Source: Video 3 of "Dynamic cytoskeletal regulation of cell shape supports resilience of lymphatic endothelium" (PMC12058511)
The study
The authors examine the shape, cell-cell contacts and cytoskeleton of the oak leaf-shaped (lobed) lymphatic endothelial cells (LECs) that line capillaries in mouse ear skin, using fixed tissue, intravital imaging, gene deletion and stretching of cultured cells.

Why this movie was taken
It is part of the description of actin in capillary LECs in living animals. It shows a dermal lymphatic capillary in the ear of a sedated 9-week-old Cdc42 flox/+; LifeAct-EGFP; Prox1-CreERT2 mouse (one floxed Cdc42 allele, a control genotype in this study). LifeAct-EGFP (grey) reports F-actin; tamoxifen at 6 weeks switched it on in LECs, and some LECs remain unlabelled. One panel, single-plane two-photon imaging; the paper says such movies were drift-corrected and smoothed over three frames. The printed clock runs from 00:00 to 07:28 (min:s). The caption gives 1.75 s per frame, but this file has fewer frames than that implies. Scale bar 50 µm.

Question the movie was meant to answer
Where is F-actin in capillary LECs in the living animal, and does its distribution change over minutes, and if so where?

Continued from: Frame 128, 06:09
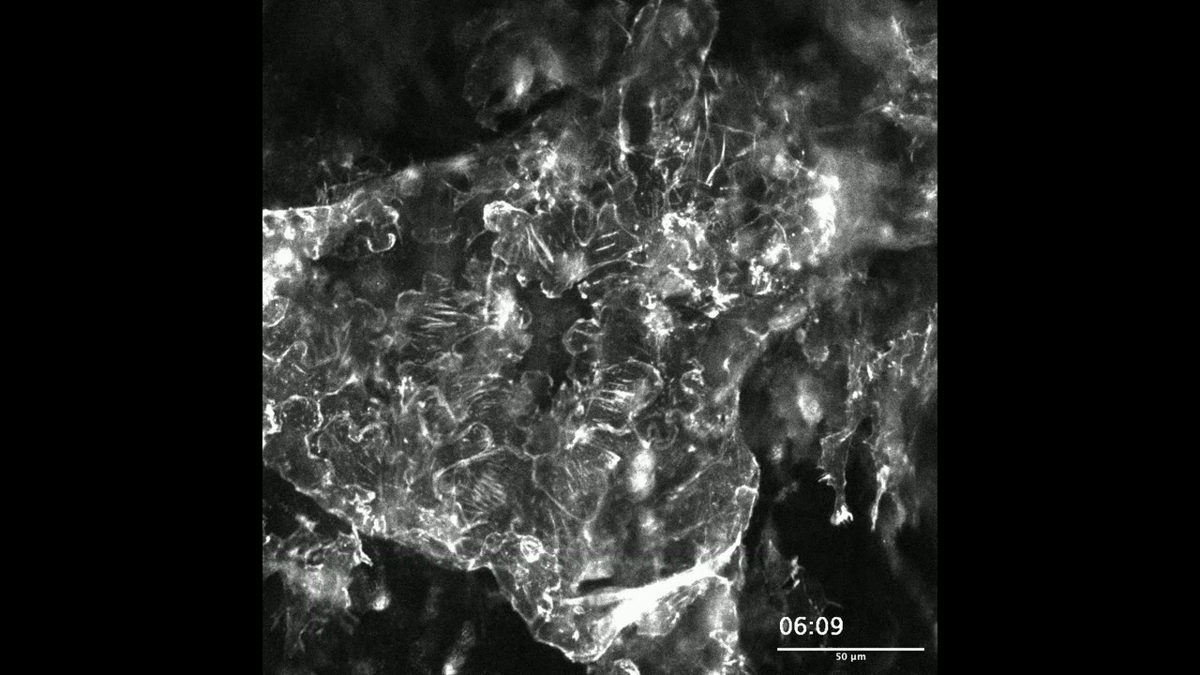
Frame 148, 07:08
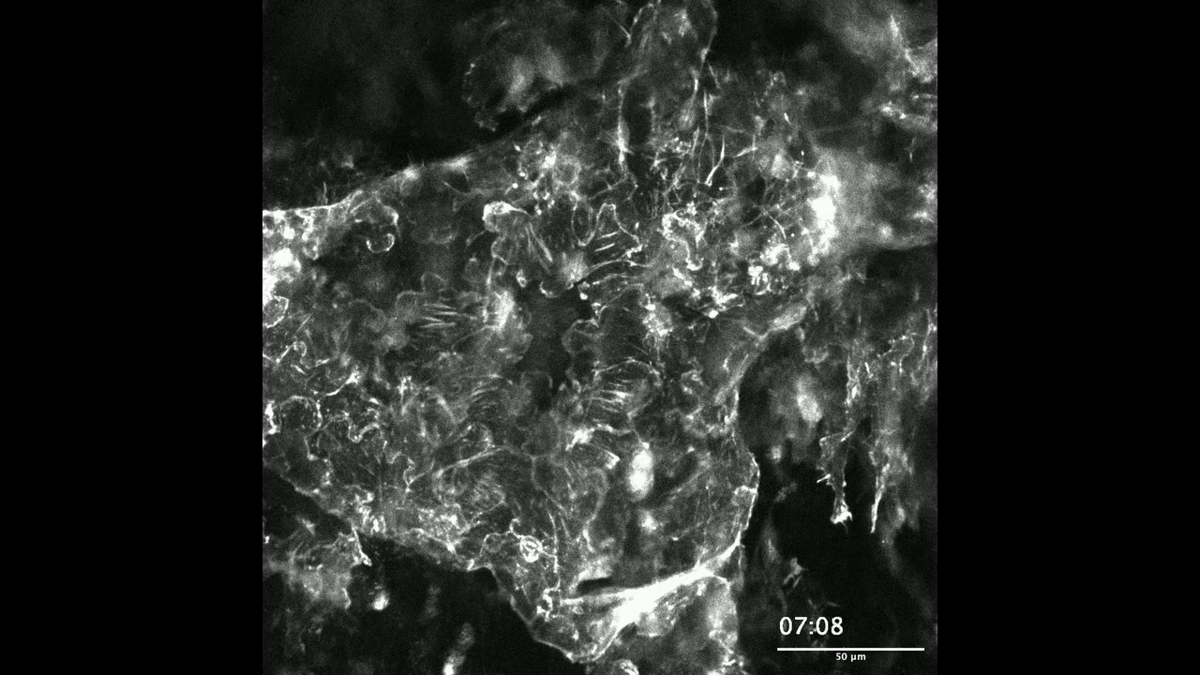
The LECs hold their neighbours and anchorage through this minute, while rims and bundles again trade definition as the slow drift continues. The rim of the lobe beside the unlabelled gap fades steadily, but its outer border stays where it was, so the flap has not retracted; an edge leaving the plane fits better than a changing lobe, though cortical actin loss remains possible.

Above it, the finger-like lobe's outline brightens in position and its short parallel bundles stay aligned. The brightly bundled cell's smooth upper arc becomes more angular, as it was late in the fifth minute, and the curled rim to its right fades. The striations beneath the smooth arc lose definition and a cell outside the lower-left wall dims too, a coordinated pattern that favours a depth shift over actin loss.

The left end is the exception. There, a small lobe beside the scalloped cell that earlier showed as a thin, simple arch becomes a brighter, zigzag margin from about 06:20, and the extra curl at the hooked arc persists. These shapes were not seen when the same margins were in view before 05:00, so they are among the better candidates for real remodelling of a lobe border.

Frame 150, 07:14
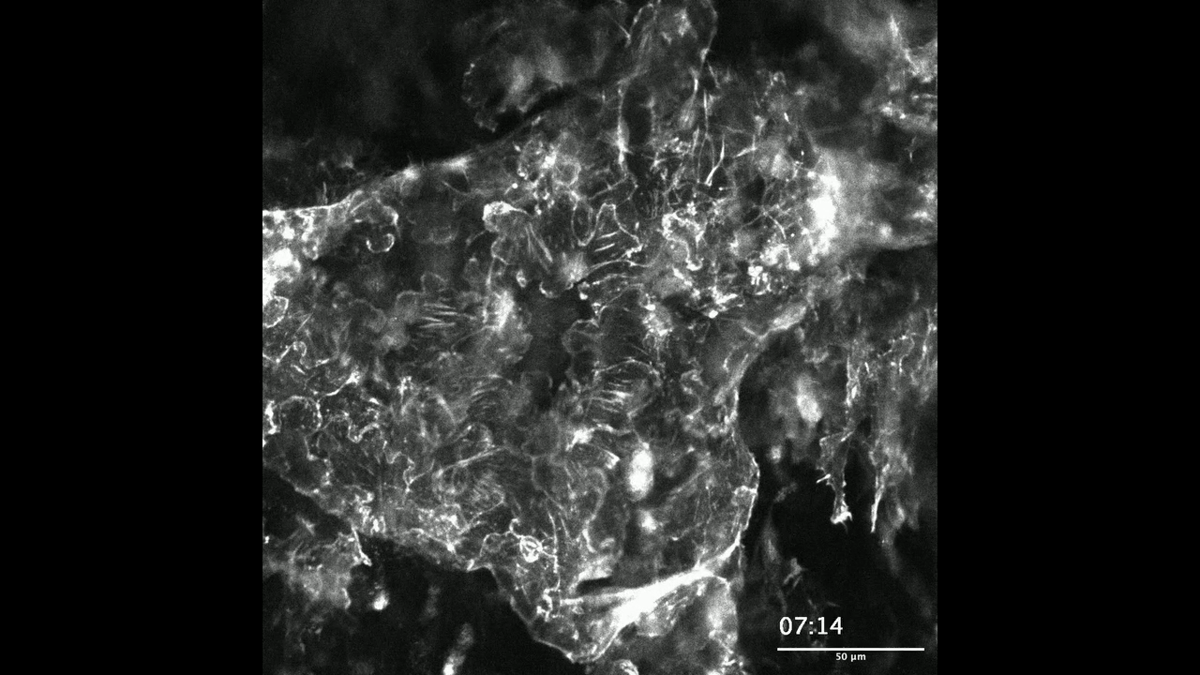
The LECs keep all their outlines, neighbours and bundles over these six seconds, and the actin changes are slight. The finger-like lobe keeps its narrow loop and short parallel bundles, and the fine arc among the clusters at the curved end holds its course. The rim of the lobe beside the unlabelled gap dims a little more without moving its border, while haze at the curved end begins to rise.

These small changes occur together across the wall, and labelled cells outside it change as well, at two to three times the usual pace for this recording. The tissue is therefore probably moving slightly in depth again, and the interval is not a clean test of whether the flaps are still when focus is steady. Nothing here needs actin assembly or loss, and subunits could exchange within these structures without altering their outlines.

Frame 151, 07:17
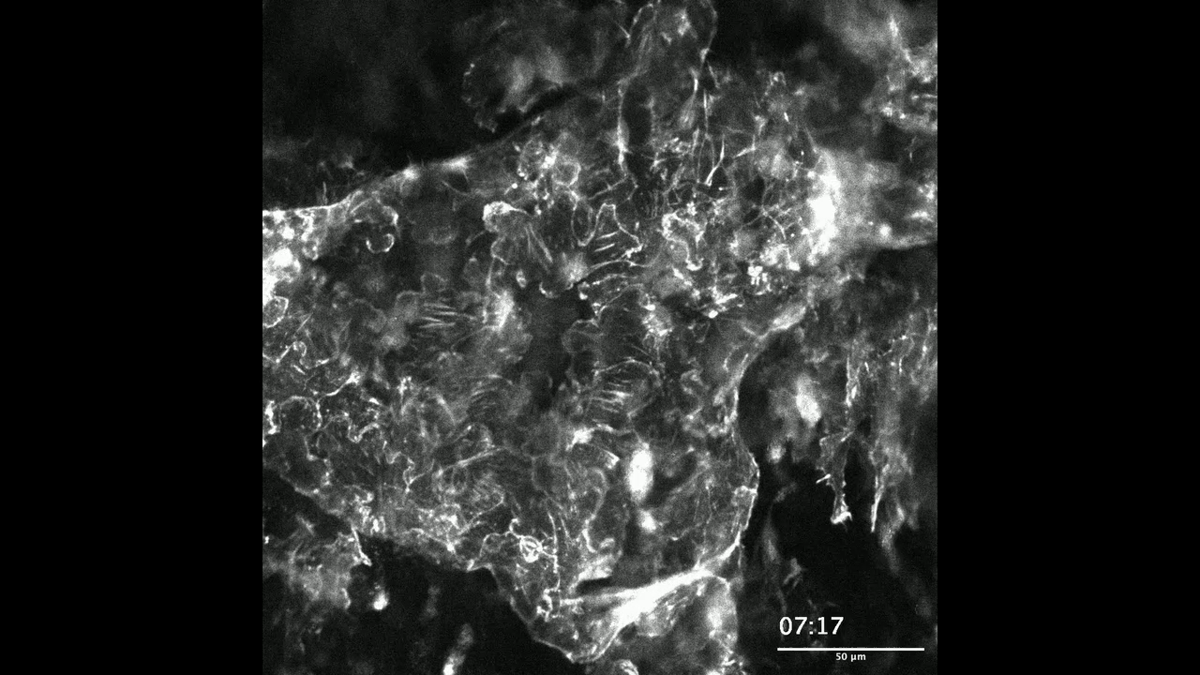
The LECs keep their architecture over these three seconds: the cortical rim of the right-hand wall, the looped margins and the short stress-fibre-like bundles near the finger-like lobe all hold shape and position. The lobe beside the unlabelled gap also keeps its border, with its rim still faint.

What changes is the signal from other structures. The rounded body inside the wall brightens and broadens, similar bodies outside the wall brighten with it, and haze rises around the actin-rich curved end. A shared change inside and outside the vessel fits a further small depth shift, bringing another layer closer to the section, better than an event in one LEC. Fast actin flicker cannot be judged here: at the stated 1.75 s per frame, images smoothed over three frames share data across a three-second gap, and subunits could still be exchanging within these outlines.

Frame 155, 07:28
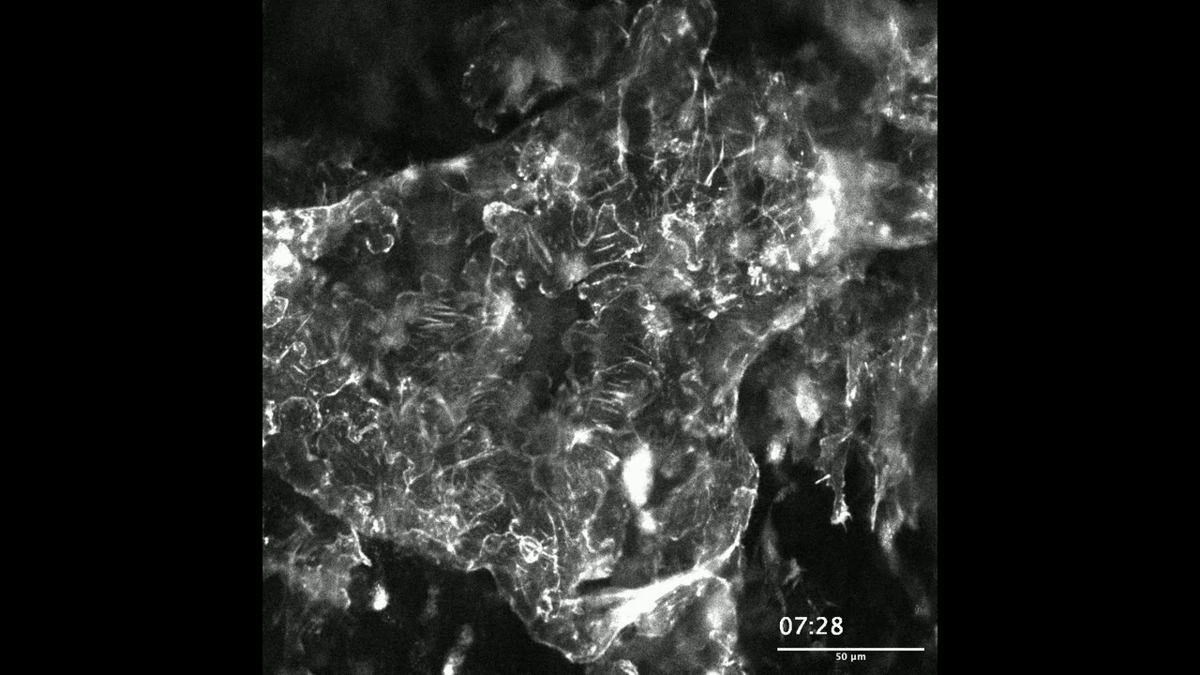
The LECs end the recording with the same neighbours, outlines and anchorage. The stress-fibre-like bundles left of the unlabelled gap and in the brightly bundled cell keep their number and direction, the cortical rim of the right-hand wall holds its course, and the spiky processes outside it neither extend nor retract. The clear change is in the rounded body inside the wall, whose bright area grows by more than a third in eleven seconds as a smaller body below it and others outside the wall also brighten. They probably belong to another layer coming into the plane, although a moving cell is not excluded.

Over seven and a half minutes, F-actin keeps its division between lobed margins and cell-crossing bundles. The four bundles left of the gap stay within about 0.3 µm of where they began. Much of the change in rims followed depth shifts, but some lobed margins, mainly the loop below those bundles and the left-end scallops, took shapes not seen earlier. This wall therefore combines a lasting bundle architecture with probable local remodelling at some lobes; subunit exchange and CDC42's role remain untested here.

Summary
LECs form the capillary wall that admits interstitial fluid. In other work, their overlapping, lobed edges are held by button-like junctions, and the flaps between them are thought to act as valves (PMC7274196). At 00:00, F-actin is divided between scalloped, punctate margins and parallel, stress-fibre-like bundles crossing cell bodies. The cells keep their neighbours and overall outlines to 07:28. The four bundles left of the unlabelled gap stay within about 0.3 µm and a few degrees of their starting course although their signal dims.

The rims change most in appearance, in three phases. Until about 04:55 mid-vessel rims and striated bundles slowly fade while left-end rims sharpen. Between 04:56 and 05:14 the whole field, including cells outside the wall, switches part of the way back. The slow trend then resumes, with a smaller shared shift after 07:08. Movement of the tissue through the plane explains most of this. The whole field also brightens by almost half between about 03:28 and 04:13, cell-free tissue included, which is not actin assembly. The lobe beside the gap keeps its outer border throughout; only its rim signal rises and falls.

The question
The movie answers this largely. F-actin lies at lobed margins, in bundles across cell bodies and in puncta. Its distribution changes over minutes, but much of that is depth. The partial return at 05:11 offers a test: afterwards the bundles repeat earlier patterns almost exactly, whereas a few lobed margins do not. A closed loop below the bundles left of the gap becomes a band (by 06:09), and the left-end scallops gain a curled limb (about 05:58) and a zigzag margin (from about 06:20). This fits dynamic cortical actin at some lobes beside stable bundles, and the authors' caption to a close-up of this recording also reports remodelling of a lobe border. Tilt of the wall could still contribute, because only one plane was imaged. Subunit exchange cannot be judged, and without a mutant the movie does not test CDC42.

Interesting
A finger-like lobe above the gap carries short parallel bundles across its axis, like rungs, clear from about 00:36 and within about three degrees of the same direction to 07:28. The LEC may use them to resist widening of the lobe. I am confident of the pattern but not of its function; staining for phosphorylated myosin and cutting the bundles with a laser would test it.

A small actin ring, about 8 µm across with bars inside and strands to neighbouring margins, sits near the lower-left wall; it is a bright clump early on and a clear ring from about 02:55. It could be a curled flap, or LEC actin surrounding a crossing leukocyte. My confidence in either is low; volumetric imaging with VE-cadherin and leukocyte labels would distinguish them.

The rounded body inside the wall is a faint glow until about 04:55, sharp by 05:11 and grows again from 07:14, in step with similar bodies outside the wall. The surrounding wall had looked much the same before 05:00 without it, so it probably moved relative to the wall: a neighbouring layer shifting, a cell in the lumen, or a labelled LEC rounding up. I am unsure; rapid z-stacks with nuclear, immune-cell and death markers, plus an EGFP-negative control for autofluorescence, would help.

